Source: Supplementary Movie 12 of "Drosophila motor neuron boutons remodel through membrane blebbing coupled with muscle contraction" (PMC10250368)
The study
The authors image the neuromuscular junction of living, semi-dissected, non-anaesthetised third-instar Drosophila larvae, at rest or after stimulation, to study how motor neurons add and change boutons (the rounded swellings of the nerve terminal) and what the cytoskeleton does meanwhile.

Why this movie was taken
It is a second example, captioned as unstimulated (at rest), of a newly formed, immature "ghost" bouton followed over time. Neurons express CD4-GFP (membrane) and Lifeact-Ruby (F-actin), both driven by NSyb-Gal4. Left panel, labelled Membrane; right panel, labelled F-actin, same field; both in grey, brighter meaning more signal. The arrow in the first frame marks the bouton of interest. The paper's live imaging is spinning-disk confocal, shown as maximum projections. The preparation can move because muscles are free to contract. The clock runs from 00:00 to 52:10, apparently min:s, so about 10 s per frame over 314 frames. No scale bar is seen in the first or last frame.

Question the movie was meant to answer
Do the shape and size of the bouton and its F-actin signal change over time, and if so, where and when relative to each other?

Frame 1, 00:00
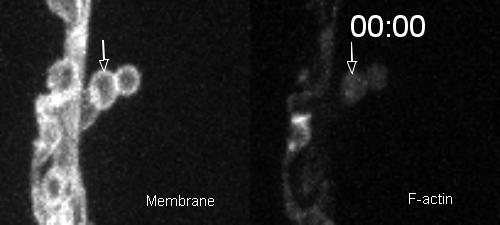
A motor neuron terminal lies here on a larval body-wall muscle, which is present but unlabelled because NSyb-Gal4 drives both reporters only in neurons. CD4-GFP outlines the thick main arbor with its crowded boutons, the swellings that hold synaptic vesicles and release glutamate onto the muscle. As the muscle grows, the neuron adds boutons to keep transmission strong. In earlier work, some first appear as ghost boutons: neuronal membrane and vesicles, but little or no postsynaptic apparatus. No postsynaptic marker is shown, so this bouton's immature status rests on the caption.

At the start, the arrowed bouton is already formed, a slightly oval membrane shell joined to a smaller, rounder distal bouton. A fainter, tapering membrane process runs from its base toward the main arbor, probably the neck that keeps it continuous with the axon. Lifeact-Ruby is weak and diffuse in both boutons, with no distinct cortical patch, whereas the arbor holds a compact, actin-rich patch on its far side. Some of the weak signal may be Lifeact not bound to filaments.

The rounded outline could reflect internal pressure against membrane tension and a thin cortex, but one frame cannot test that. The movie asks whether an unstimulated bouton is static, or whether its shape and F-actin change, and in what order.

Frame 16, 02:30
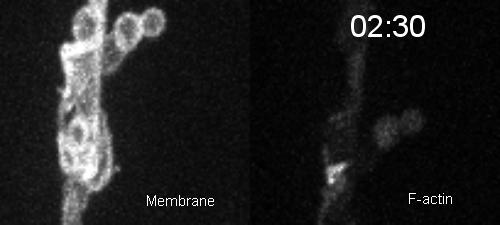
The arrowed bouton and its distal partner are essentially stable over these two and a half minutes: each keeps its rounded membrane shell, their relative size and their contact. The whole arbor shifts back and forth with them, most likely because the muscle contracts beneath it. At 01:00 the pair appears doubled in the membrane view, caught at two positions during one large jolt, and by 01:10 it is back with the same outlines. That it recovers without separating suggests that both boutons are firmly connected to the arbor.

Lifeact-Ruby stays weak and diffuse in both boutons, with no lasting cortical patch, so neither growth nor local actin assembly is evident yet. By contrast, the actin-rich patch in the arbor changes from a flat bar to a more oblique wedge, starting before the last large shift. This may be filament turnover, though tissue tilt could contribute. At 02:30 the tissue moved between the two channels, so actin cannot be mapped onto membrane there.

The faint process I called a neck looks broad and membrane-bounded, so it may instead be a partly hidden bouton.

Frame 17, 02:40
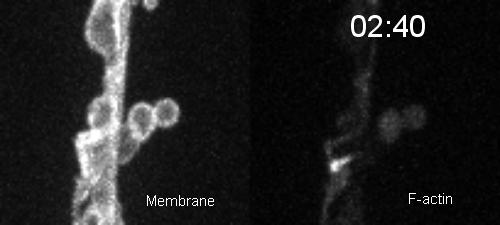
The muscle has most likely relaxed or recoiled, carrying the arbor back along its axis within ten seconds; the swellings newly in view are existing parts of the terminal, not new boutons. The arrowed bouton and its distal partner come through this large excursion still joined, with nearly the same size and rounded outlines, so brief mechanical displacement does not visibly remodel or detach them. The arrowed bouton tapers to a membrane-bright base over the fainter compartment, as before, consistent with a connection there, although projection overlap could look the same.

The two channels now align closely, so actin can be mapped onto membrane again. Lifeact-Ruby fills both boutons weakly instead of tracing their membrane shells, which suggests sparse filaments or unbound reporter, with no strong cortical actin. The intense patch lies at the arbor's far margin, just beyond the bright transverse membrane band, and is now narrower and more oblique; filament turnover and tissue tilt both remain possible.

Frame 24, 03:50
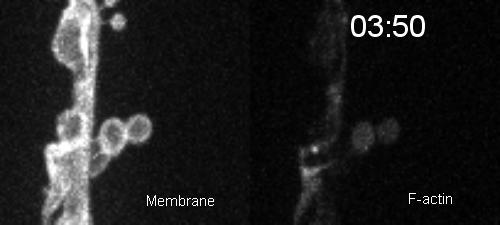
Actin is being reorganised within the main arbor while the ghost bouton stays quiet. Within ten seconds of the last note, the intense Lifeact-Ruby wedge dims and a compact actin spot brightens at the outer corner of the transverse membrane band. By 03:50 the spot has moved stepwise along the band toward the arbor's straight shaft, and the wedge has thinned to a weak line. Because the spot shifts relative to the membrane corner, bulk tissue movement alone cannot explain it, and local filament assembly and disassembly become more likely. A moving patch, or successive assembly at neighbouring sites, could look the same, and focus drift may add to the dimming.

The arrowed bouton and its distal partner keep roughly their size, their contact and a weak, diffuse Lifeact signal through another tissue shift. Actin activity is therefore local, and remodelling in the arbor has no visible counterpart in the boutons. The faint compartment at their base keeps a rounded membrane edge, which favours a partly hidden bouton over a simple neck.

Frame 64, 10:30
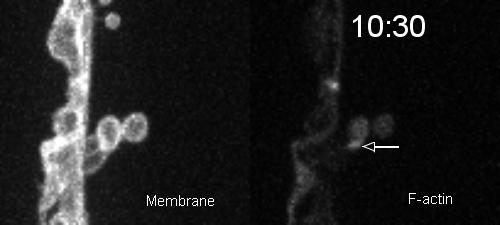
Actin now reaches the arrowed bouton from the arbor side, and the bouton shrinks as it arrives. The weak Lifeact line at 03:50, which I read as a wedge remnant, was probably the start of this: the line brightens first near the arbor, reaches the bouton from about 05:00, and spans the gap by 06:00. Then the arbor end fades, and by 09:20 a compact patch is left at the base, where it still sits at 10:30. Actin could be moving along the connection, or assembling at the bouton end while disassembling behind; bulk Lifeact signal cannot separate these.

Meanwhile the bouton loses about a fifth of its projected area, fastest between about 04:00 and 05:30, and does not regain it. It is still a little larger than its partner, which changes much less, so general tilt or focus change is unlikely to explain it. Shrinkage and the arriving line begin together, before the compact patch forms. That would fit local contraction or actin-driven emptying of the bouton, but neither is tested.

A thin membrane line crosses the faint basal compartment along a similar path, probably the true neck or a boundary between two compartments. In the arbor, the spot on the transverse band is gone by 07:10, and another brightens closer to the neighbouring varicosity.

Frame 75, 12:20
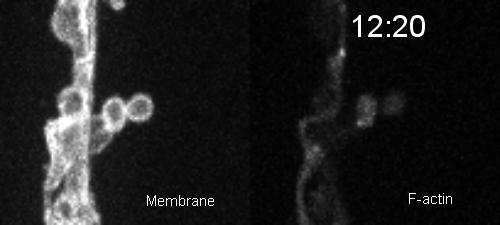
Actin at the arrowed bouton's base is persisting and appears to be drawn into the bouton's proximal end. At 10:30 Lifeact-Ruby forms a small patch projecting toward the arbor. It then stays at that lower corner as a narrow spot, and by 12:20 it is a broader patch inside the membrane-bright, tapered base. Lasting about two minutes through tissue shifts, it is more likely a filament-rich domain near the neck than noise. Local assembly or inward flow could account for this, and a small tilt could exaggerate the inward shift.

The bouton keeps its oval outline and approximate size, with only a brief rounding around 11:40, so basal actin does not by itself produce continued shrinkage. The partner remains round and dimmer, which suggests that the actin is regulated separately in each bouton.

In the arbor, the spot beside the neighbouring varicosity moves farther from it along the connecting stretch, mainly after 11:20. A bright membrane line shifts similarly, consistent with a coupled membrane–actin structure, though sequential assembly could look the same.

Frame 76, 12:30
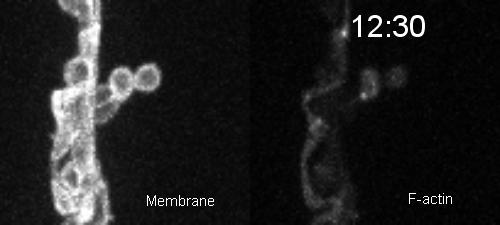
Muscle movement, most likely a contraction or relaxation, carries the arbor and both boutons along together within ten seconds, and neither bouton visibly grows, shrinks or detaches. The arrowed bouton looks slightly rounder above its tapered base, but this is within its earlier frame-to-frame variation.

Actin remains concentrated at that base. The broad Lifeact-Ruby patch is again a compact spot at the corner nearest the arbor, with a faint tail pointing toward it. The inward shift I suggested at 12:20 is therefore better read as fluctuation or tilt around a persistent basal domain than as steady flow into the bouton.

The membrane line through the basal region is clearer now, running from the arbor to the bouton's base between two dim, rounded areas. With the channels closely aligned, the actin tail falls roughly along it, which favours a thin, actin-containing neck, although a boundary between two partly hidden boutons could look the same. Filaments there could brace the neck, but this interval does not test that.

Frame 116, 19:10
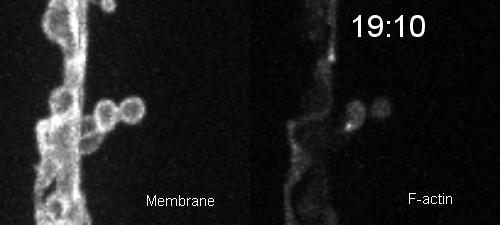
Actin at the arrowed bouton's base is behaving as a lasting domain, while actin in the presumed neck comes and goes. The Lifeact-Ruby spot stays at the corner nearest the arbor for most of the interval, broadening at 13:40, weakening near 15:40 and then tightening. A faint line reappears beside it by 15:50, is clearest at 18:00 running toward the arbor, and has largely faded by 19:10. It again follows the thin membrane line, which strengthens the case for an actin-containing neck. Filaments probably turn over there, with a more stable pool at the bouton end, though slight focus changes could also hide a thin line.

The bouton flickers between rounder and more oval outlines, but beneath that it keeps slowly shrinking, losing a further 5–10% of its projected area. The loss is gradual and does not step down with the line at 18:00, so no single neck episode can be tied to it. Lifeact also remains clearly brighter in the bouton's body than in its round partner.

In the arbor, the patch along its far edge becomes more diffuse, while the spot on the connecting stretch persists with little further displacement after 13:40.

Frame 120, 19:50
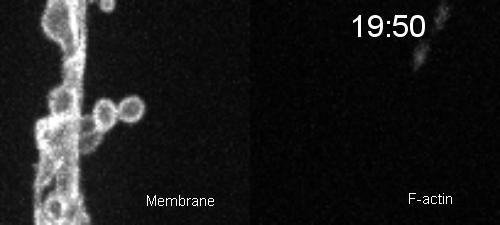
Muscle movement most likely carries the terminal out of the Lifeact-Ruby image at 19:50, so the sudden blank is not actin loss. Signal from the whole arbor and both boutons disappears within ten seconds, leaving two elongated patches well away from the arbor's usual place. CD4-GFP still shows the terminal intact, which suggests that the tissue moved between the two channel exposures. The patches could be the two boutons, displaced and smeared, or another stretch of terminal brought into view, so they say nothing reliable about actin distribution.

Before that, actin at the arrowed bouton's base spreads from the tight spot at 19:10 into a broader band along the proximal end by 19:30–19:40, with a short tail toward the arbor. Filaments are probably redistributing or assembling around the persistent basal domain, though slight tilt could contribute. Both boutons keep their membrane outlines and contact, so this broadening has no clear shape counterpart.

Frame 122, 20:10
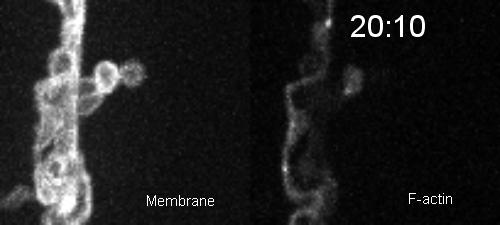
The terminal has settled back after the muscle movement, with the arbor and arrowed bouton intact. The return of Lifeact-Ruby at 20:00 confirms that the blank at 19:50 was displacement, not actin loss.

The distal partner almost vanishes from both channels at 20:00. By 20:10 its membrane is back as a dim, speckled disc without a bright rim, at about its former size and still touching the arrowed bouton. This fits the muscle tilting the partner partly out of the imaged depth, leaving mainly its cap in the projection. Retraction and regrowth within twenty seconds is much less likely. Its near-absent Lifeact signal therefore does not show actin disassembly.

The arrowed bouton stays oval and keeps a brighter actin spot at its basal corner above diffuse signal, so the basal domain survives this excursion. In the arbor, Lifeact-Ruby forms a thin, nearly continuous line along the far margin, but the altered depth prevents reading that as new assembly. The membrane line between the two dim basal areas remains, though neck actin is not distinct.

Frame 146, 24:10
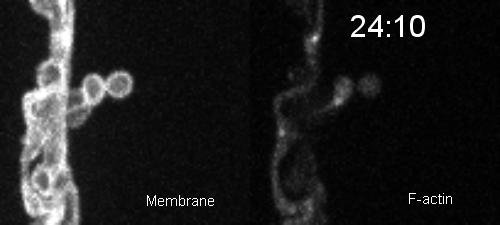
Actin is building up again along the presumed neck, continuous with the lasting domain at the arrowed bouton's base. A faint Lifeact-Ruby tail is back by 20:50, reaches toward the arbor most clearly at 22:50–23:30, and by 24:10 is thicker next to the bouton but fainter near the arbor. It follows the membrane line between the two dim basal areas, so renewed filament assembly in the neck is likely, with the bouton end again the more stable part.

The distal partner regains its bright membrane rim and weak Lifeact signal by 20:50, supporting tilt rather than retraction. Its rim now encloses about the same area as the arrowed bouton's, or slightly more, so the original size difference has disappeared. This comes mainly from the arrowed bouton's slow shrinkage; the partner has not clearly grown. Basal actin could be squeezing the arrowed bouton, or its contents could be returning through the neck, but neither is reported directly.

In the arbor, the broad triangular actin patch at 20:50 thins and fluctuates, consistent with continuing turnover.

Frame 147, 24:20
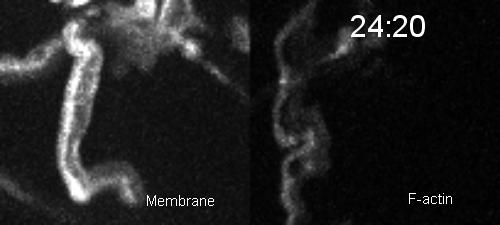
A strong muscle movement, probably a contraction, carries the terminal along its axis within ten seconds and brings other membrane into view. The CD4-GFP image now shows long, smooth, bent processes that look more like axon or another branch than bouton-rich terminal. Neither the arrowed bouton nor its partner can be identified there, so this reflects displacement, not remodelling or loss.

Lifeact-Ruby still shows the familiar arbor, shifted less, so the tissue moved between the channel exposures and actin cannot be matched to membrane here. The arbor's actin outline appears shortened and more folded further along, as expected if the muscle shortens beneath it, though movement during acquisition could distort it.

The basal actin spot and its tail toward the arbor move with the arbor, keeping nearly the same spacing and direction. The basal actin domain and presumed neck actin thus seem mechanically tied to the terminal and survive the jolt. The partner's expected position lies behind the clock, so its actin cannot be judged.

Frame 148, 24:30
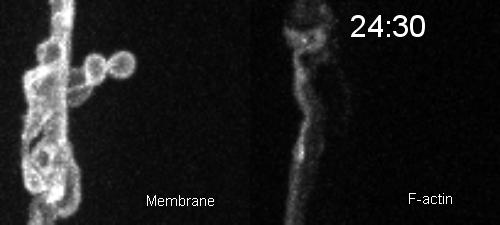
The muscle has most likely relaxed or rebounded, bringing the terminal back into the membrane view within ten seconds, so its absence at 24:20 was displacement rather than remodelling. CD4-GFP shows the arrowed bouton and its partner still joined through a narrow waist, each with a complete, bright rim. The partner remains rounder and slightly larger, so the size order seen at 24:10 has survived a strong jolt. That makes a passing tilt a less likely explanation, though not an excluded one.

The membrane line still runs from the arbor to the arrowed bouton's base between two dim, rounded areas. The attachment has therefore held, but whether the line is a neck or a boundary between compartments stays open.

Lifeact-Ruby now shows a long, mostly smooth process with no recognisable boutons, probably another stretch of axon or terminal that moved into view between the two exposures. The missing basal spot and neck signal therefore cannot be read as actin disassembly.

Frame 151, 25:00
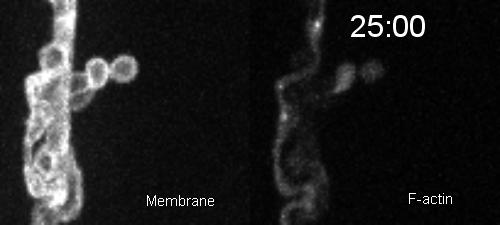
The terminal has ridden out another muscle movement, and actin at the arrowed bouton's base has survived it. At 24:40 the membrane view again slides along the arbor's axis, then both channels settle by 24:50. The smooth process it exposes beyond the crowded boutons resembles the Lifeact-Ruby process at 24:30, so that was probably the stretch adjoining the arbor.

Lifeact-Ruby now extends from the bouton's basal corner up through its body, brighter than in the partner, with a short tail toward the arbor. Filaments may have spread inward from the basal domain, but a focus change could brighten the whole bouton, and there is no sustained cortical ring. Actin along the rest of the neck is only faint and broken.

The arrowed bouton stays oval and the partner round and larger, still touching, so the size order persists. In the arbor, the broad patch has become a thin line along the far margin, much as after the 19:50 jolt, which suggests that tilt contributes alongside any turnover.

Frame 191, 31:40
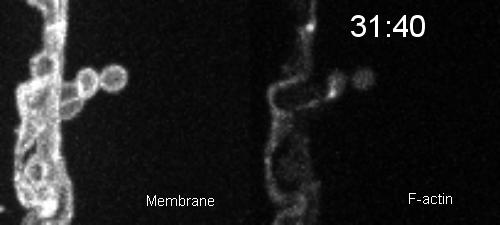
Actin in the presumed neck and at the arrowed bouton's base is rising and falling partly out of step. At 26:10–27:10 Lifeact-Ruby marks a thin line from near the arbor to the bouton, while the bouton's own signal is spread through its body with no compact basal spot. The line then fades, and by 29:30 a bright spot has formed at the basal corner; by 31:40 spot and line are both strong and nearly continuous. Filaments may move along the neck into the base, or assemble at each site in turn. The basal domain is therefore recurrent, not always compact as I implied.

The partner's Lifeact stays weak and even, so a general focus change is unlikely to explain this. The arrowed bouton becomes slightly narrower, with a brighter, tapered base, and its partner stays larger, but the change is too small to assign to actin contraction.

In the arbor, the spot just beyond the transverse band spreads at 28:20 and is gone by 31:40, consistent with local filament turnover.

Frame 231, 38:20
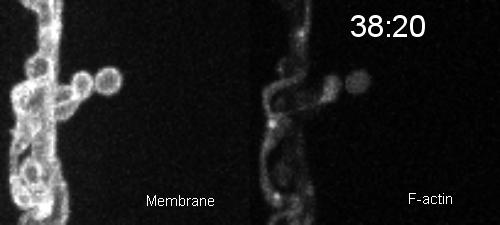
Actin at the arrowed bouton's base passes from a compact cluster into a broader pool inside the bouton. Lifeact-Ruby forms a nearly continuous neck line at 32:50 and a tight basal spot at 33:50–35:00. By 36:10 the spot has spread into the bouton, and the arbor end of the line has faded. At 38:20 signal fills much of the bouton body, with only a faint, broken line behind. Spread of filaments inward or fresh assembly there would both fit.

The bouton goes on shrinking slowly, losing about 5–10% of its projected area, and stays oval. The loss is spread over the interval with no distinct step when the actin spreads, so the shape change cannot be timed to that redistribution. The partner keeps nearly its size and its even, weak Lifeact, giving no clear sign of receiving displaced volume. At 33:50 a thin membrane bridge links the pair, supporting a true narrow neck between them.

In the arbor, a bright actin spot appears on the far margin by 36:10, then lies farther along at 37:10 and back nearer the band at 38:20. This probably reflects successive assembly or a mobile patch.

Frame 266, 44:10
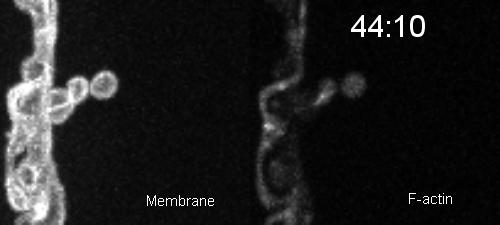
Actin at the arrowed bouton's base goes through repeated concentration and spread. Lifeact-Ruby, which filled the bouton body at 38:20, condenses into a bright basal spot by 40:20. The thin neck line then extends toward the arbor, longest around 41:20, and shortens and fades over the next two minutes. Meanwhile the basal signal spreads: by 43:00 it runs up through the bouton body, at 43:30 it is a compact basal spot again, and by 44:10 it is an oblique streak from the base along one side. Spread into the body is therefore reversible within about half a minute, which argues for recurrent redistribution or turnover over steady one-way flow.

The bouton loses roughly another tenth of its projected area and remains oval, with small frame-to-frame changes of outline. The loss is gradual across these actin cycles and is not tied to any one condensation. Contraction could contribute, but nothing here reports force. The partner keeps its size, contact and even Lifeact, so neither growth nor detachment is evident.

In the arbor, the patch beside the transverse band dims after 39:20 and is broader again by 44:10, consistent with independent local turnover.

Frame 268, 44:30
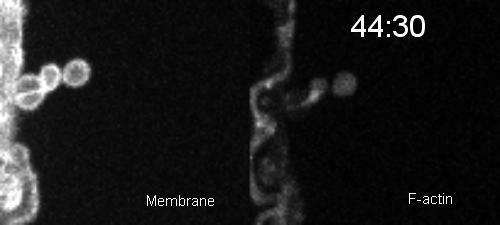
Muscle movement, probably a contraction and partial recoil, carries the terminal sideways and rolls it slightly, while the arrowed bouton and its partner stay attached. CD4-GFP shows the arbor covering more of the basal region at 44:20, then uncovering it at 44:30. There, two dim, rounded areas bulge beyond the arbor's edge with the bright membrane line between them. This supports a partly hidden bouton beneath the arrowed one, although the line could still be a neck crossing it or a boundary between two compartments. The arrowed bouton looks rounder at 44:20 and oval again at 44:30, so this is flicker or tilt, not lasting remodelling. A thin membrane bridge to the partner is visible at 44:20.

Lifeact-Ruby's oblique streak is centred on the bouton's base by 44:20, and by 44:30 a short tail points toward the arbor. Filaments may be redistributing toward the neck, but the roll could foreshorten the streak, and the channels are offset at 44:30, preventing exact mapping onto membrane.

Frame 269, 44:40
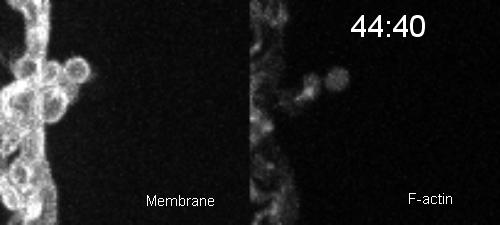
Another muscle movement, most likely a contraction, shifts the terminal within ten seconds and brings deeper or neighbouring arbor into the membrane view. CD4-GFP now shows a smooth process with rounded swellings on both sides, including a large, bright-rimmed one where the two dim basal areas lay. Ten seconds is too short for boutons this size to grow there unnoticed, so these are probably existing boutons, or the same terminal caught at two positions during the z-stack. The hazy membrane beneath the distal partner fits such overlap. This frame therefore cannot settle whether the basal line is a neck or a boundary.

The partner keeps its size and round rim, and the smaller arrowed bouton probably still lies beside it, its base obscured by overlap. Lifeact-Ruby shows both boutons, with the basal actin domain still bright toward the arbor and the partner weak and even. The domain thus survives this jolt too. The arbor's blotchier actin is probably due to displacement, and the channel offset prevents mapping it onto membrane.

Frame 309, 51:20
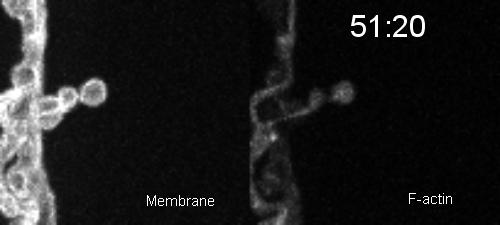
Actin leaves the arrowed bouton's base and accumulates in the presumed neck, and the bouton goes on shrinking. Lifeact-Ruby's basal spot is no longer distinct by 45:50: basal signal falls by about 40% after 44:50, the bouton body also dims, and the neck line brightens. Filaments could be moving from base to neck, or disassembling in one place and assembling in the other. The neck line shortens near 48:00 as the base partly brightens, blurs at 49:10, then rebuilds until it runs nearly continuously from arbor to bouton at 51:20.

The bouton loses about a quarter of its projected area over this interval, gradually at first and faster after 50:10, when it also becomes rounder and exposes a thin membrane bridge to its partner. Neck actin is rebuilding at that time, but cause and order are unresolved. The partner keeps its size, so it shows no sign of taking up the lost volume, and general tilt is a poor explanation.

The actin line again follows the membrane line, favouring a neck crossing a partly hidden bouton. Partner Lifeact rises by about a quarter and becomes patchier from 50:10, making it brighter than the arrowed bouton; this may be assembly or more unbound reporter.

The large swelling at 44:40 is gone by 44:50, confirming displacement or overlap rather than growth.

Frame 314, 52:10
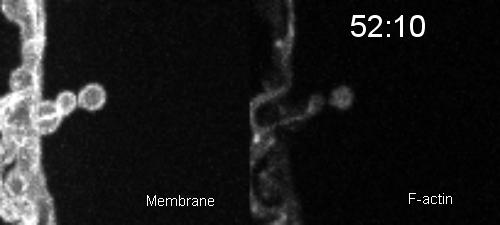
The arrowed bouton holds its newly small, round form to the end while actin still lines the presumed neck. CD4-GFP shows only slight size flicker over these 50 seconds, and the larger partner stays attached through a narrow contact. The shrinkage at 51:20 was therefore not a single-frame tilt, and the partner's unchanged size argues against a maintained one.

Lifeact-Ruby runs along the membrane line throughout and hooks up one side of the bouton's base at 52:10, fading slightly near the arbor. The neck thus probably keeps filaments after the bouton has become smaller, but whether they cause or stabilise that form is untested. The partner's Lifeact looks less patchy again but keeps its raised brightness, so the patches may be noise while the overall rise is not.

In the arbor, a spot brightens on the far margin by 51:40–51:50 as the one nearer the neck weakens, suggesting local turnover. Over the movie, this unstimulated bouton shrinks substantially, its rim diameter falling by more than 40%, while its actin moves repeatedly between neck, base and body. The size loss is nearly continuous, so it does not follow each actin episode one by one.

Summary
A motor neuron adds boutons to its muscle terminal, and F-actin can shape or brace their membrane. Here an unstimulated, already formed ghost bouton sits between the arbor and a distal partner. CD4-GFP shows it shrinking almost continuously, from the larger member of the pair (00:00) to a small, round bouton (52:10): rim diameter falls by over 40% and rim-bounded projected area by about 65%. Loss is fastest at about 04:00–05:30, slow afterwards, and quicker again near 50:30. The partner becomes rounder as their broad contact narrows to a bridge, but its area stays within about 5–10%. Lifeact-Ruby starts weak and diffuse. A line extends from the arbor side to the bouton at about 04:00–06:00, leaving a basal patch by 09:20. Actin then recurs in the presumed neck, base and body until about 44:50–45:50, when the base dims and the neck brightens. Arbor actin patches turn over at other times. Muscle movements (for example 19:50, 24:20, 44:40) displaced the terminal without detaching the bouton.

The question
Largely answered for this bouton. Shape and size change: the arrowed bouton shrinks by more than half in projected area while the partner, a control in the same field, keeps its size, so tilt or focus alone is a poor explanation. F-actin changes mainly at the bouton's base and presumed neck, with spread into the body (38:20, 43:00). The first actin arrival coincides with the fastest shrinkage (about 04:00–05:30), and neck actin rebuilds during the late shrinkage (about 50:30). Between these, size falls gradually through several actin cycles, so individual episodes are not matched by steps in size. Movement between channel exposures and maximum projection limit small measurements. Correlation in one unperturbed bouton cannot show that actin causes the change. The bouton's birth is not shown.

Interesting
First, the pair reverses its size order because one bouton shrinks. The partner gains too little to account for the loss, and CD4-GFP summed over the arrowed bouton falls by nearly half while the partner's is about level. The membrane of the basal compartments brightens from about 30 minutes, so contents may return toward the arbor, though roll of the arbor could also brighten that region. I am confident of the shrinkage, not of the destination. Volumetric imaging, with photoactivated cytosolic protein in the bouton, would test it. In earlier work some ghost boutons stabilised and others disappeared (PMC2724735); which path this one takes is unknown. In the companion unstimulated movie another bouton becomes smaller as actin appears along its neck, so the association may recur.

Second, the partner's Lifeact nearly doubles and overtakes the arrowed bouton's after about 45:00, although the partner's size and CD4-GFP barely change. Arbor Lifeact also rises, so part may be a general increase in reporter signal. A cytosolic reference colour and Lifeact photobleaching would separate filament assembly from unbound reporter.

Third, recurrent actin follows the membrane line across two basal compartments. It may brace or squeeze a neck, or carry material along it, or the compartments may be partly hidden boutons rolling into view. I am moderately sure of the alignment, unsure of its function. Super-resolution or electron microscopy would resolve the anatomy; acute actin or myosin inhibition, or laser cutting of the neck, would test function.

